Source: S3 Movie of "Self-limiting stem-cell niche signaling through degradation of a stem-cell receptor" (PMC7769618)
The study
The authors work on the Drosophila testis, where germline stem cells surround the hub, a cluster of somatic niche cells at the apical tip. Hub cells secrete the ligand Dpp, which signals to the stem cells through the receptor Tkv. The authors ask how this signal is kept short-range.

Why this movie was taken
It is one of the FRAP (fluorescence recovery after photobleaching) experiments on the ligand. Dpp-mCherry is expressed in hub cells only (updGal4 with tubGal80ts, adult males kept 4 days at 29°C). The testis is dissected and imaged live by confocal microscopy. Single grey channel: mCherry signal, over some tissue background. The circle marks the bleached region, here the entire hub (561 nm laser, 100% power, 15 iterations). One frame every 10 s; printed clock 00:00 to 04:50, read as min:s. Scale bar 10 µm. The exact moment of bleaching is not labelled, and the bright areas outside the circle are not identified.

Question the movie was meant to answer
How does the Dpp-mCherry signal in the hub behave over the minutes around and after bleaching?

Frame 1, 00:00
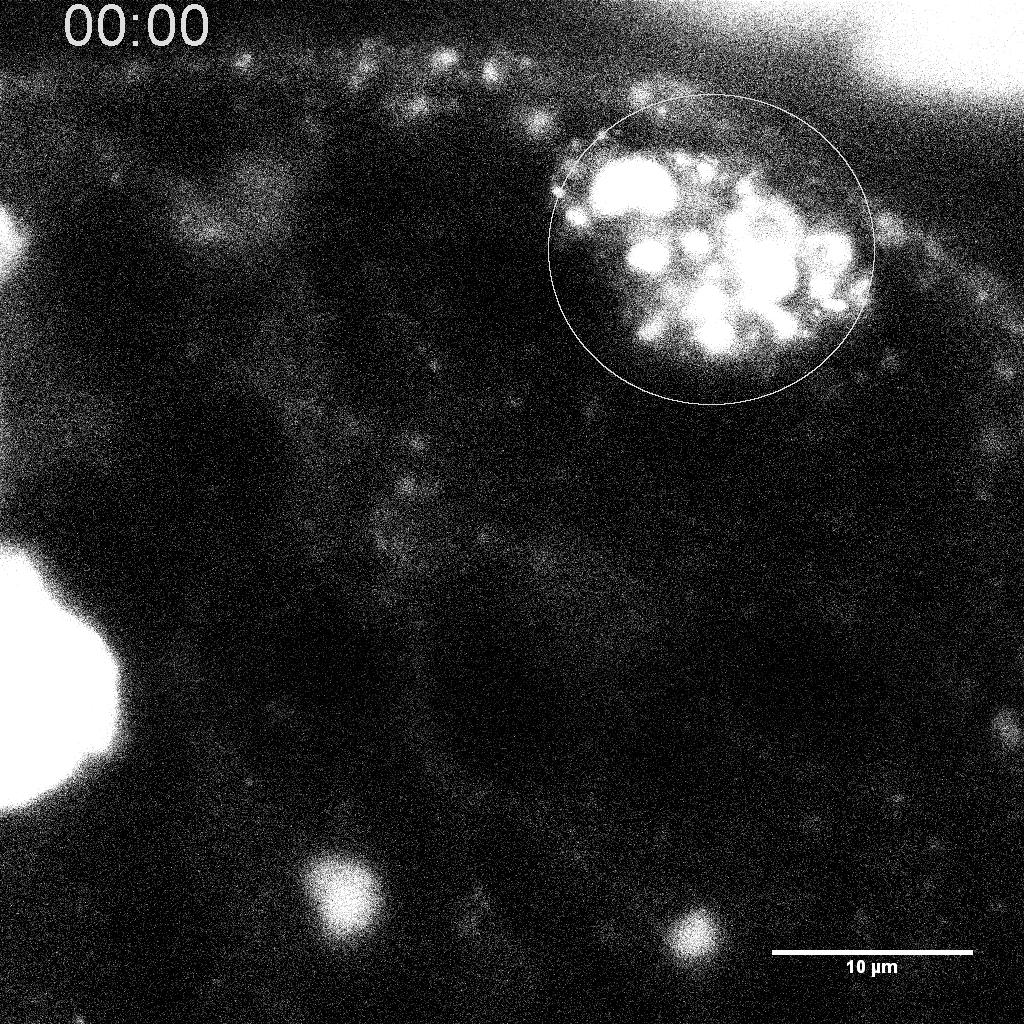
The hub is a tight cluster of somatic cells at the testis tip, and the germline stem cells ring it closely enough to receive its short-range signal. Hub cells synthesise the BMP ligand Dpp, pass it through the secretory pathway and release it. Stem cells bind it through Tkv, which, from other work, drives Mad phosphorylation and represses the differentiation gene bam (PMC12458193). Later work found that a diffusible fraction of Dpp also reaches cells outside the niche, where it promotes differentiation (PMC10850516). Here only hub cells make Dpp-mCherry, so bleaching the entire hub should remove most of the visible ligand at its source. Any later rise could come from newly made and matured mCherry, which is usually slow, from unbleached ligand moving in from outside the circle or from other depths of the hub, or from bleached mCherry that reverts to its bright state.

At this point the hub still holds its ligand, so this is most likely the pre-bleach state. Dpp-mCherry fills the cluster as crowded bodies, from small puncta to saturated masses about 4 µm across, over a weaker haze. The bodies are probably secretory or endolysosomal compartments, where mCherry persists well, though extracellular ligand between hub cells and some autofluorescence could contribute. The neighbouring germ cell region is nearly dark, so any ligand that has spread there is too dilute to stand out from background. Faint puncta along the testis edge could be ligand or autofluorescence.

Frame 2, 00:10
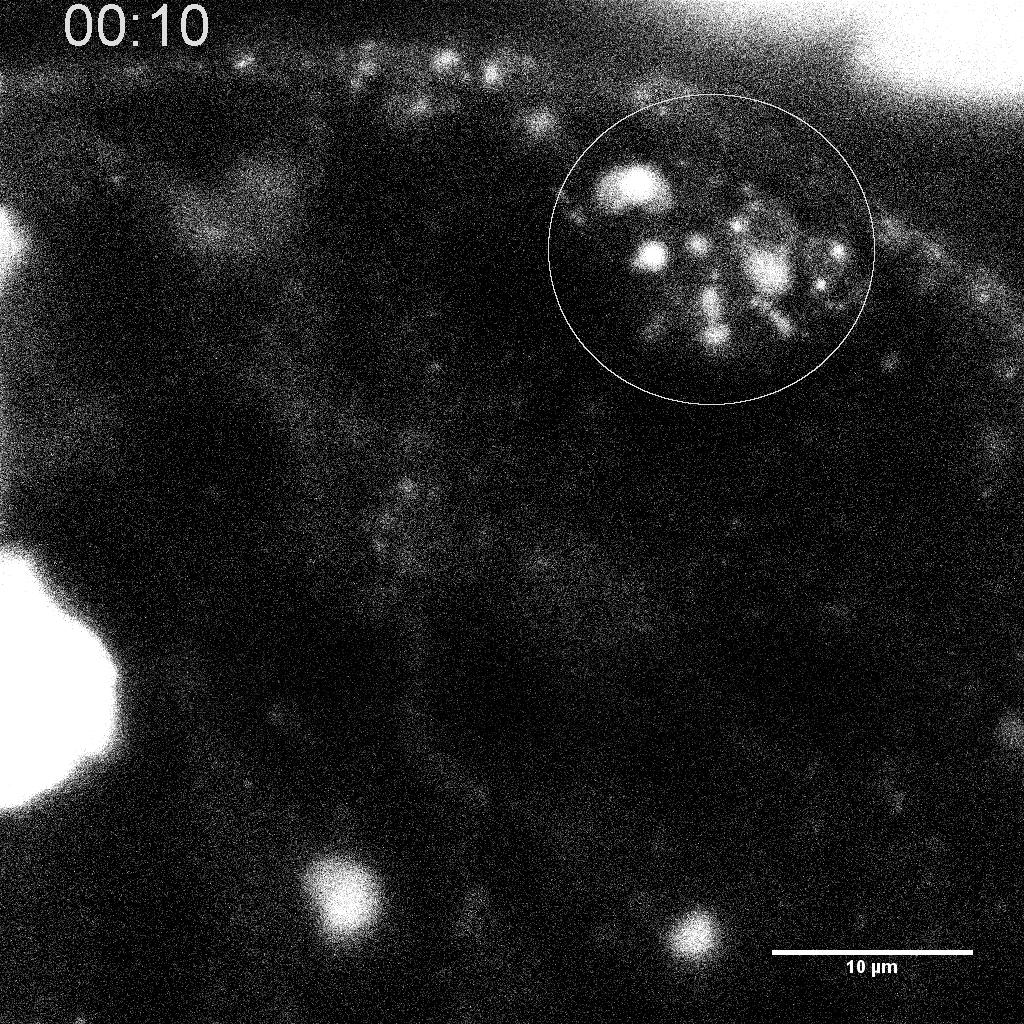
The laser has bleached the hub's Dpp-mCherry within this interval, confirming 00:00 as the pre-bleach state. At least two-thirds of the hub's signal is lost, a minimum because the brightest bodies were saturated beforehand. Signal collapses only in and right around the circle, while bright areas elsewhere hold steady, so this is photodestruction rather than secretion, degradation or focus drift. The ligand itself is presumably still there, now mostly invisible, and the hub cells have not necessarily stopped making or releasing it.

Bleaching was incomplete. The densest bodies survive, dimmer and in the same places, which suggests they are ligand-rich compartments that stayed put for these 10 s, though part of the residue may be the autofluorescence reported in hubs (PMC10850516). The haze between them has fallen by about four-fifths; it was probably dilute ligand plus blur from the bodies. Two dark, round centres, about 2 µm across with faint rims, now stand out and could be large endolysosomes or nuclei. Recovery must be judged against this residual signal, and any refilling within seconds could already be hidden in it.

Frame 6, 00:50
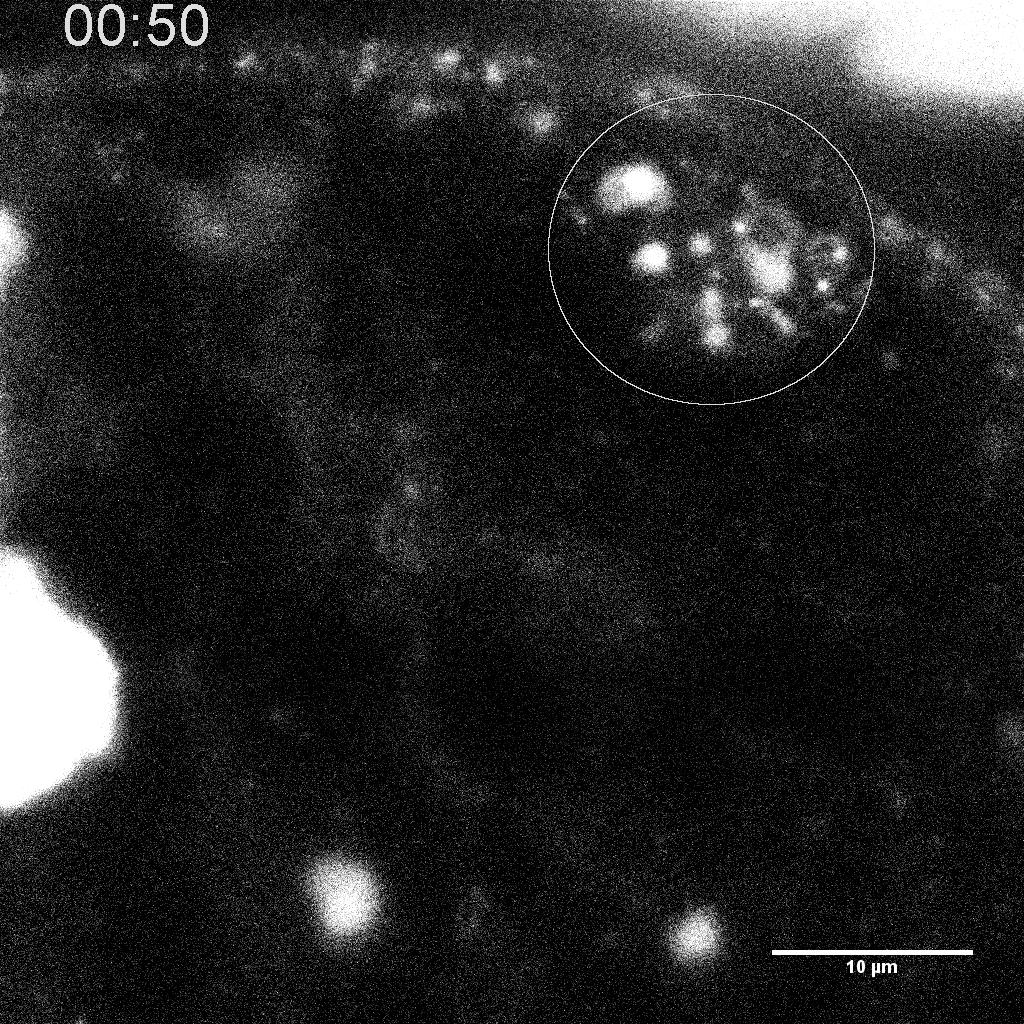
Over these 40 s the hub regains a small part of its visible Dpp-mCherry. The residual signal rises by about 8%, in nearly every frame and well above frame-to-frame flicker, yet this restores only about 4% of what the laser removed. The rise is shared by the surviving bodies and the haze between them, and is proportionally larger in the haze. Bright areas outside the circle stay level and the testis-edge puncta dim slightly, so this is neither a general brightening nor, probably, a large recovery masked by imaging bleach.

A small fast component could be mobile ligand exchanging within the hub or arriving from depths the laser bleached less. Reversible darkening of the fluorophore, a known problem in FRAP (PMC4169462), or a slight settling of focus could give the same rise. Newly made mCherry needs many minutes to mature, so it is an unlikely source. The modest size fits a hub with little unbleached ligand within reach, but it does not show that Dpp is immobile inside the hub or that secretion has stopped.

The bodies remain distinct and the two dark centres do not fill, which supports separate, slowly exchanging compartments. The largest body's bright part shifts slightly, probably through internal rearrangement or small movement in depth.

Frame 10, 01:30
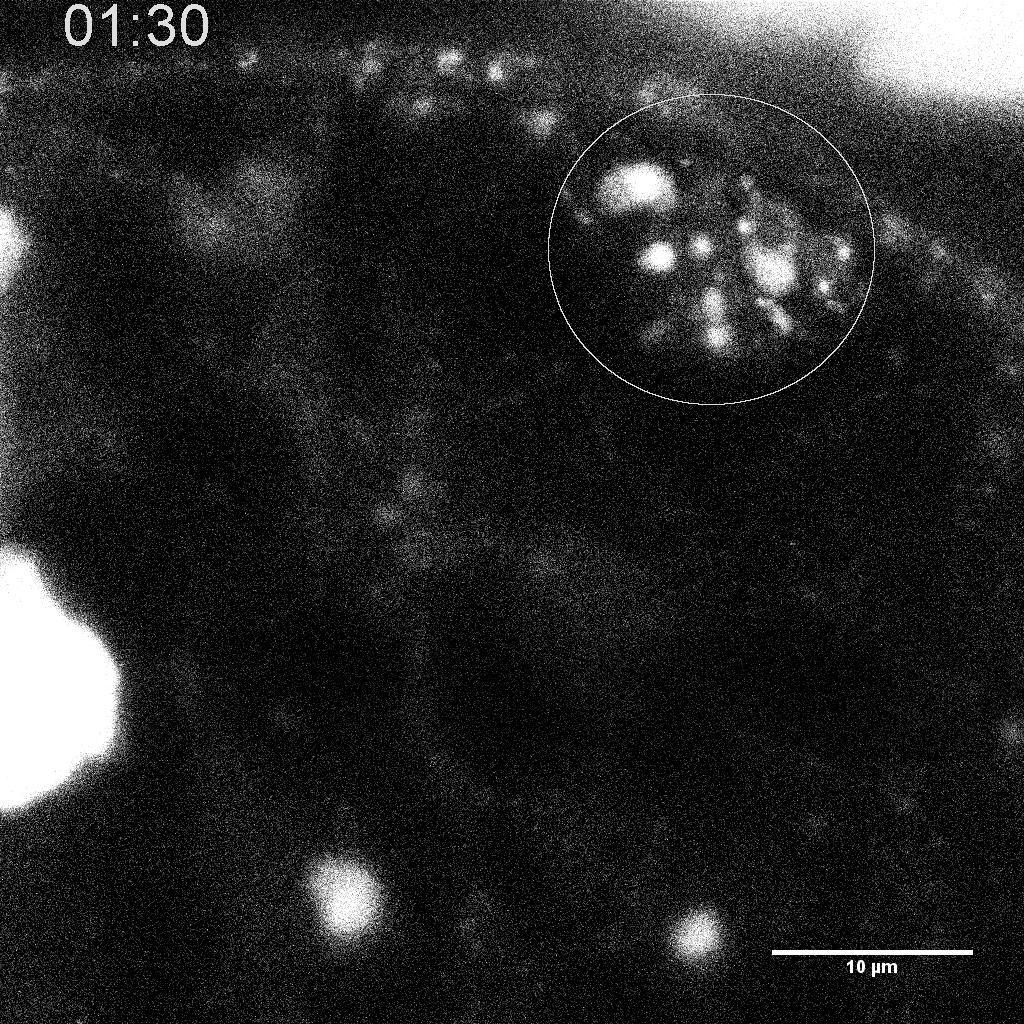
The hub's small early rise in Dpp-mCherry is levelling off 80 s after the first post-bleach frame. Residual signal gains only another 1 to 2% over this interval, far short of refilling. The large bodies keep their places and relative brightness, the space between them stays dim, and the two round centres remain darker than their surroundings. No brightening front enters from the hub's edge, and the germ cell region stays near background, so there is no sign of a sizeable unbleached pool exchanging with the hub. A rise that slows this early points to a small, quickly exhausted component, whether mobile ligand or fluorophore recovery.

The finer compartments are less static. In the last two frames, a few faint puncta become distinct on the side of the hub facing the testis edge, and a short streak sharpens beside the outermost puncta. These are probably small vesicles carrying residual ligand, moving within hub cells or drifting into the focal plane, since mCherry made after the bleach would hardly have matured yet. Such movement would show that hub traffic continues, but it redistributes surviving signal and is not recovery. Secretion of bleached ligand would go unseen.

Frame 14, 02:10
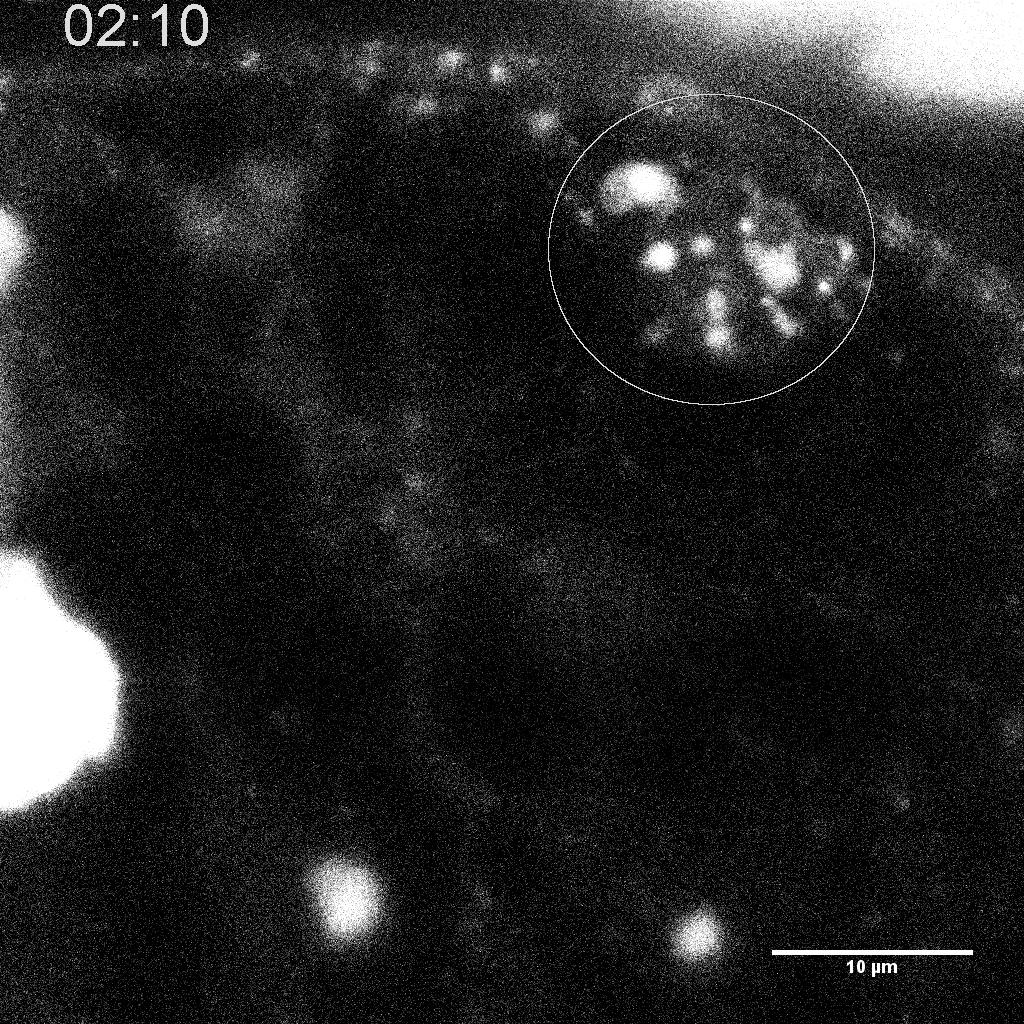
The hub's Dpp-mCherry has reached a plateau two minutes after the first post-bleach frame, with only about 6% of the lost signal regained. The large bodies keep their places and relative brightness, the space between them stays dim, and no gradient enters from the stem-cell side. Visible ligand is therefore barely replenished on this timescale, either from outside or by newly matured mCherry. The big bodies behave like long-lived stores, probably endolysosomal, though slow secretory compartments would look the same.

Small carriers at the hub's outer side remain the changeable part. The short streak beside one punctum has faded by 02:10, a faint punctum near the testis edge has lost its distinct spot, and the outermost punctum has become elongated. Vesicle movement or tubulation could do this, as could slight shifts in depth. Because the features seen sharpening earlier now fade without net gain, they support redistribution of residual signal rather than the start of recovery.

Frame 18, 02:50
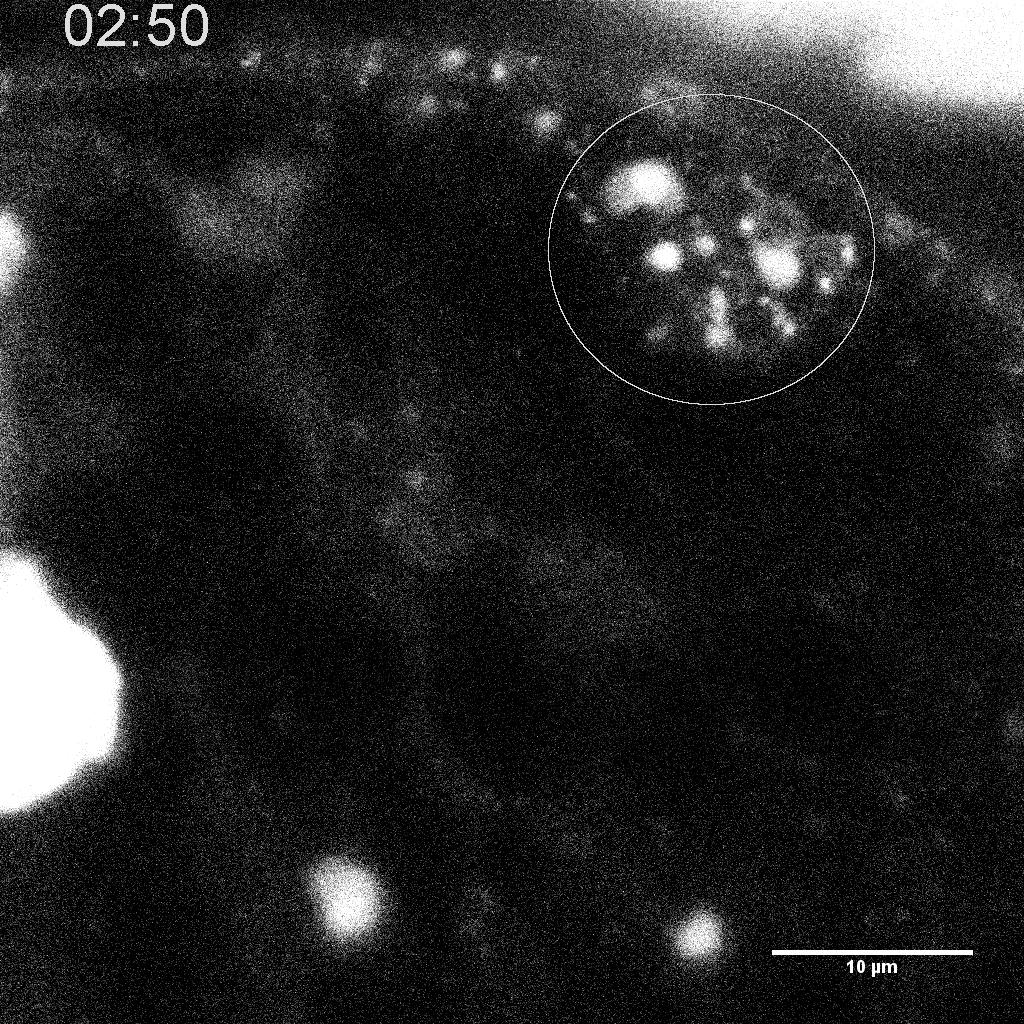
The hub's Dpp-mCherry stays on its low plateau 160 s after the first post-bleach frame. Its dimly lit interior gains almost nothing more, no gradient enters from the surrounding germ cells, and the large bodies persist. Further exchange between these stores and any unbleached ligand therefore remains too slow or too small to detect.

What changes is how the surviving ligand is arranged. The large body on the outer side of the hub becomes rounder as its shoulder recedes, while its core brightness hardly changes. The compartment could be rounding up or drawing in a smaller neighbour, but a slight tilt or depth change could do the same, and the steady core gives no sign that ligand is being concentrated. Beside it, a rod-shaped structure separates into smaller spots by 02:50, which suggests a row of vesicles or a tubule breaking up. The bodies on the opposite side shift together by only a fraction of a micrometre, more like slight tissue movement than independent transport.

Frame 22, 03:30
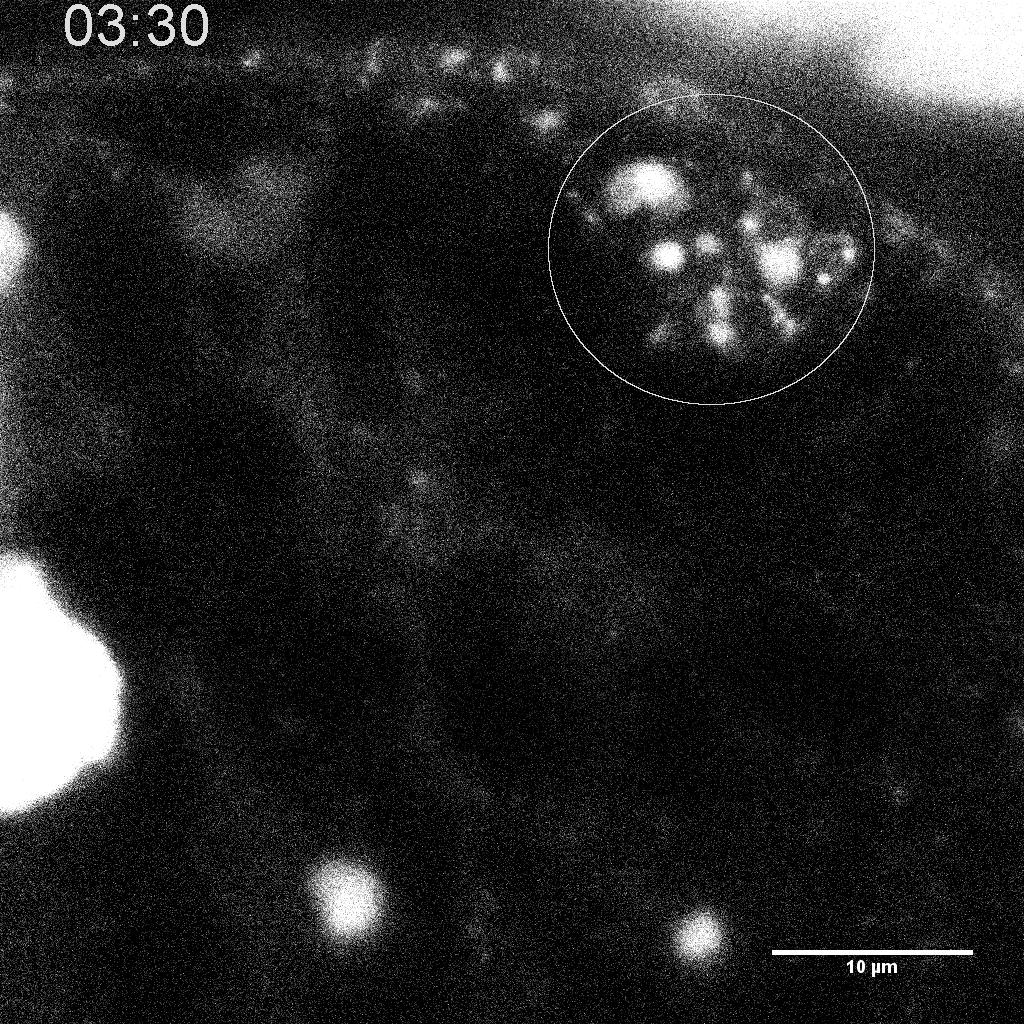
The hub's Dpp-mCherry does not rise further by 200 s after the first post-bleach frame. The large bodies keep their places and relative brightness, the space between them stays dim, and no signal advances from the germ cells. Newly made ligand, if the hub is still producing it, probably remains mostly unseen while its mCherry matures.

The rod beside the large outer body looks continuous again from 03:00 onward, so my reading at 02:50 of a tubule breaking up was premature. A persistent tubule or a tight row of vesicles, briefly resolved into spots by noise or focus, fits better.

Near the hub's outer edge, a faint rim around one dark centre is clearer by 03:30, with two compact puncta lying along it. At about 2 µm, this is probably an enlarged endolysosome with ligand near its membrane or small vesicles docked to it, although a nucleus cut near its edge remains possible. The puncta stay distinct and the centre stays dark, so residual ligand remains compartmentalised.

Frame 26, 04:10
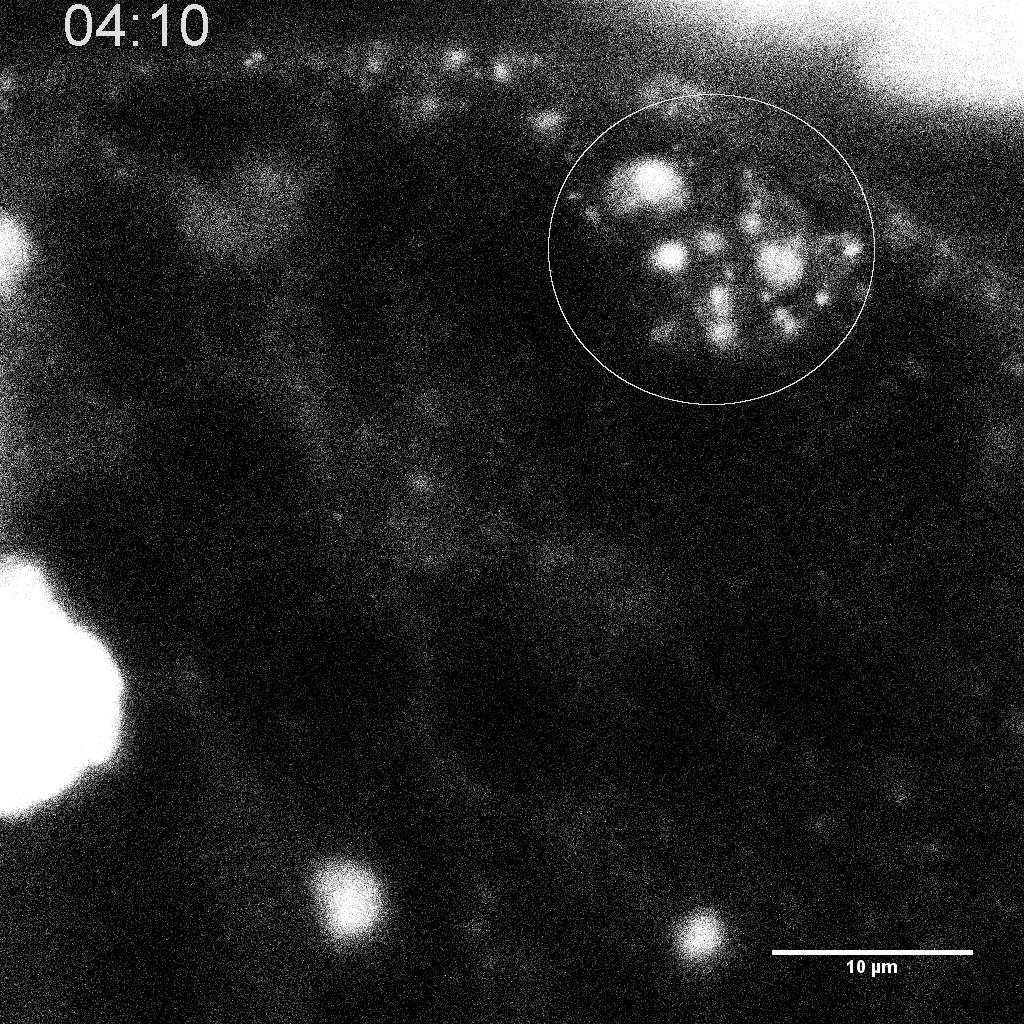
The hub's small carriers rearrange while its overall Dpp-mCherry stays on its low plateau, 240 s after the first post-bleach frame. The large bodies persist, the space between them stays dim, and no signal enters from the germ cells.

The clearest movement is near the hub's outer edge. One of the two puncta beside the dark centre stays close to its place until 03:50, lies about 1 µm away at 04:00, and has slipped back by roughly a third of that distance at 04:10, while its large neighbour barely moves. A quick displacement with partial return suggests a vesicle moved along the cytoskeleton or pulled on a tether, though 10 s sampling cannot show its path. The rim around the centre also becomes incomplete, so this punctum was at most transiently docked; a compartment changing shape or tilting out of focus could explain the rim.

The rod also resolves into a two-lobed body and a separate small spot through 04:10. This revives my breakup reading from 02:50, either as a tubule dividing or clustered vesicles separating. Both changes redistribute surviving ligand and add none.

